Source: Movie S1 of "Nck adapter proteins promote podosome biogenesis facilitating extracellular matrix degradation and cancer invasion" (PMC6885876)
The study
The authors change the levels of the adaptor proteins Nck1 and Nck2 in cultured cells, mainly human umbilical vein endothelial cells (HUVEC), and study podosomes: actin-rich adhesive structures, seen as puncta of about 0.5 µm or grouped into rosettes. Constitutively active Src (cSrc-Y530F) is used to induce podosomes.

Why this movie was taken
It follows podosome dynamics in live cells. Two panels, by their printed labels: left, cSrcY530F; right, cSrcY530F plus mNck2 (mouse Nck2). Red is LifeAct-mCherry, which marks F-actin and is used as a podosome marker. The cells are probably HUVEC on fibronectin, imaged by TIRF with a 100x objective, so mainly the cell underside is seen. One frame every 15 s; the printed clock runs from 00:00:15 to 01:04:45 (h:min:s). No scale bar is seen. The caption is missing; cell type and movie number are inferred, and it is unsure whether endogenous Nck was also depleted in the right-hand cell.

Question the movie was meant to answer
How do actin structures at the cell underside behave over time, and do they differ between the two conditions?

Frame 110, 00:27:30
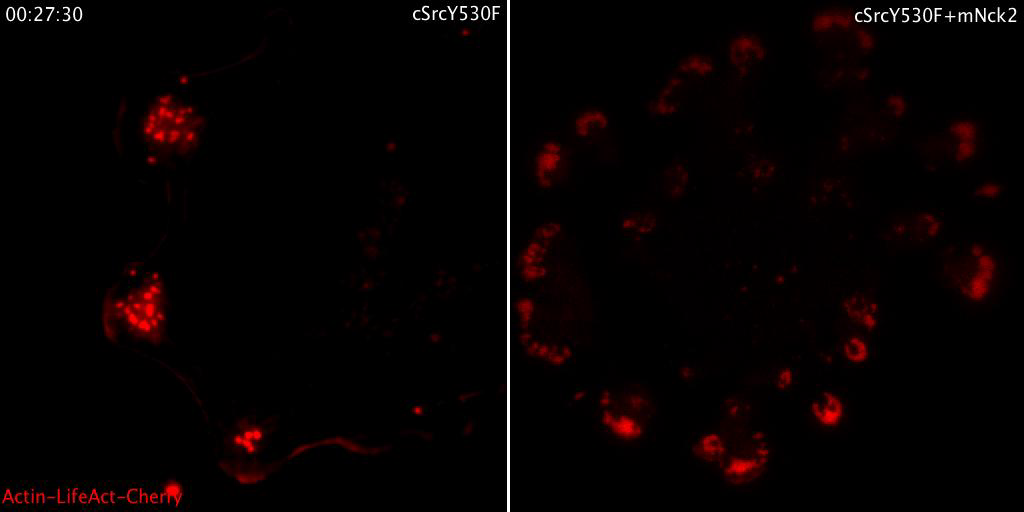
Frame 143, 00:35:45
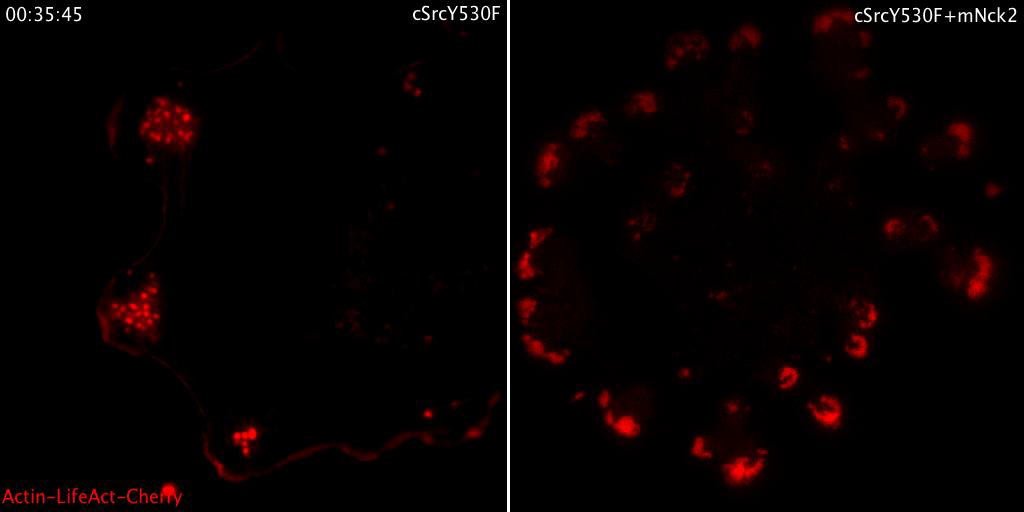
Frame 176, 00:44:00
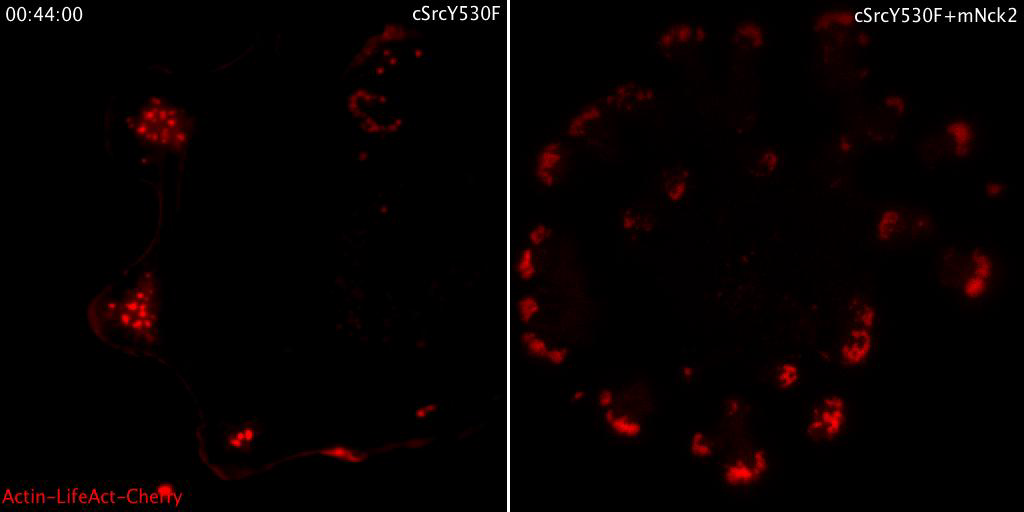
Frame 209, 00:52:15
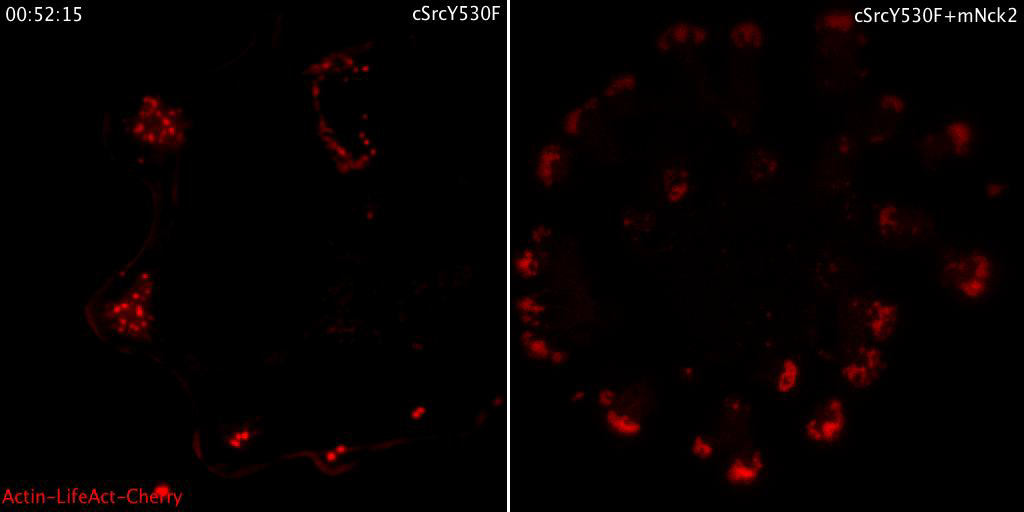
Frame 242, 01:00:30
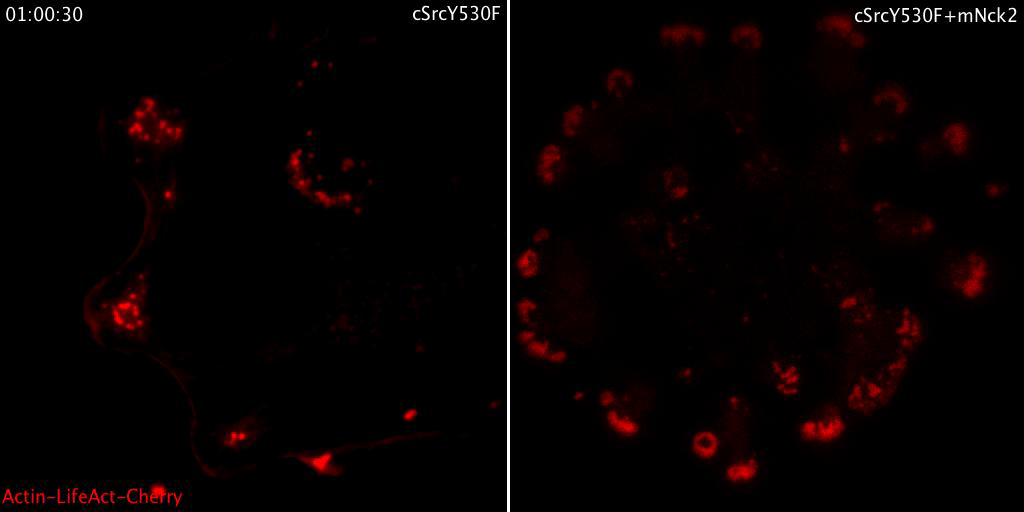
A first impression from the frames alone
The ring budded from the lowest crescent and the late clean ring appear to be the same lineage, reopening after about 20 min in a compact state. Seen: one end of the lowest crescent curls into a small ring (about 26:00) and collapses to a compact streak (about 33:00). That compact group stays near the same place through 52:15, then opens into the clean ring by about 55:30-56:15 and widens to the end. The notes treated the bud as short-lived and the late ring as a separate event, but the contact sheets show a compact body at this site throughout. Inference: a fission product can stay quiescent and later re-enter ring expansion, so collapse is not death of the site. A refractory period or slow build-up of a local activator could set the delay.

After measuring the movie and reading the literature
A budded actin ring closes, then reopens
In one Src-activated cell with extra Nck2, one small actin ring that pinched off a larger crescent closed into a hook and then a clump without ever vanishing, and about 26 minutes later the same clump opened into a clean, widening ring.

The tests that could explain this behaviour cannot be run here: there is one actin channel, one cell of this condition and one clear event. What can be settled is identity, and there the first reader is right. The early bud and the late ring are one lineage.

The left end of the lowest crescent curls into a small ring at about 24-26 min, remains joined by a thin thread at 27 min, and is free by about 30-31 min. Its hole is lost and it becomes an L or hook. Tracked every 15 s, it moves at most 4 px per frame, and neighbouring masks overlap by 0.75 at worst and 0.90 typically. Its brightness stays at 0.82 or more of the cell's bright level, whereas the measure falls to 0.04-0.10 where puncta truly vanish. It is smallest at about 48 min and has a hole again at about 55 min, before roughly doubling in area. Early hole, loss and return hold at six thresholds, with one stray frame.

"Quiescent" fits poorly. For most of the 26 min without a closed ring the object is a slowly shortening hook; it is a compact clump for only 6-7 min. It changes more slowly in the middle, which a resting state would also predict, but it never stops. Ongoing rosette remodelling is the simpler reading. The proposed refractory period or local activator is untested.

Two results went against a wider claim. A neighbour that seemed to repeat the cycle keeps a hole in some frames at higher thresholds, so it is only suggestive; the other three assemblies examined do not repeat it. And apparent shared timing with other assemblies changes with detrending, with the neighbour's correlation falling to zero. Neither repetition nor synchrony is claimed. The paper's other two movies, in different conditions, show no clear case.

The source paper reports de novo formation, fission and fusion; its one time-lapse figure, S2, ends at the fission fragments. Figures 1-3, 6, 7 and S1, S3, S4 show no dynamics. The nearest opened paper, on rosette fission in Src-transformed fibroblasts, reports rosettes lasting hours, so a surviving daughter is expected. What remains new is a daughter closing and reopening in place, which I did not find in the passages read or in nine searches of open titles and abstracts. It is a modest single-event extension of known rosette behaviour.

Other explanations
1. Local refractory period or slow activator build-up (first reader): about 0.1. FOR: slower middle phase. AGAINST: one delay only; actin never leaves; the compact phase is only 6-7 min. It cannot be tested with one actin channel.
2. Cell-wide cue timing the closing and reopening: about 0.1, undecided. FOR: minima of B (185), right-edge crescent (179) and A (194) lie close; detrended correlation with A is 0.65 for the right edge, 0.54 for the parent, 0.50 for the lower pair. AGAINST: B, the supposed best partner, has detrended r = -0.01 (shift p 0.39); the right edge has shift p 0.09; parent and left groups change sign from raw (-0.26, -0.23) to detrended (0.54, 0.27), and their minima come at 219 and 211. Result depends on detrending, so synchrony is neither shown nor excluded.
3. Disappearance and arrival of another group from elsewhere: under 0.03; refuted at 15 s sampling.
4. A new rosette nucleating within the same few pixels as the remnant: cannot be excluded; single podosomes are not resolved.
5. Focus, display or compression artefact: about 0.02.

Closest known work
Nearest: PMC5765046 (opened, passages), rosette fission in Src-transformed fibroblasts: enlargement, concavity and cleavage into daughters; median 78 min between fissions; median lifespan 204 min for de novo rosettes. Same: budding, and survival over this time span is expected. Left as new: one daughter that loses its hole and later reopens in place, not described in the passages read.
PMC4382279 (opened, passages): invadosome rings expand by assembly at the outer rim and loss at the inner rim, often fuse, then disappear. Same: ring expansion. Differs: no reopening.
PMC3206032 (opened, passages): ventral adhesive actin waves, stated to be distinct from podosomes.
PMC10202956 (abstract opening only): oscillations of single podosomes and waves in clusters. PMC5481797 (abstract opening only): expanding and contracting dorsal ruffles. Different structures or scale.

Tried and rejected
Vanish-and-replace: rejected with positive controls. Static dormancy: not supported by area and shape correlation. Neighbour B as a second case: withdrawn to suggestive after the threshold test. Site (858,352) and two interior clumps: not repeats. Shared timing between assemblies: the raw correlations of a check did not survive consistently when detrended over frames 130-259; claim dropped. Rg in a check was discarded for frames 126-175 because the parent's tip enters the window; connected-component areas are used.

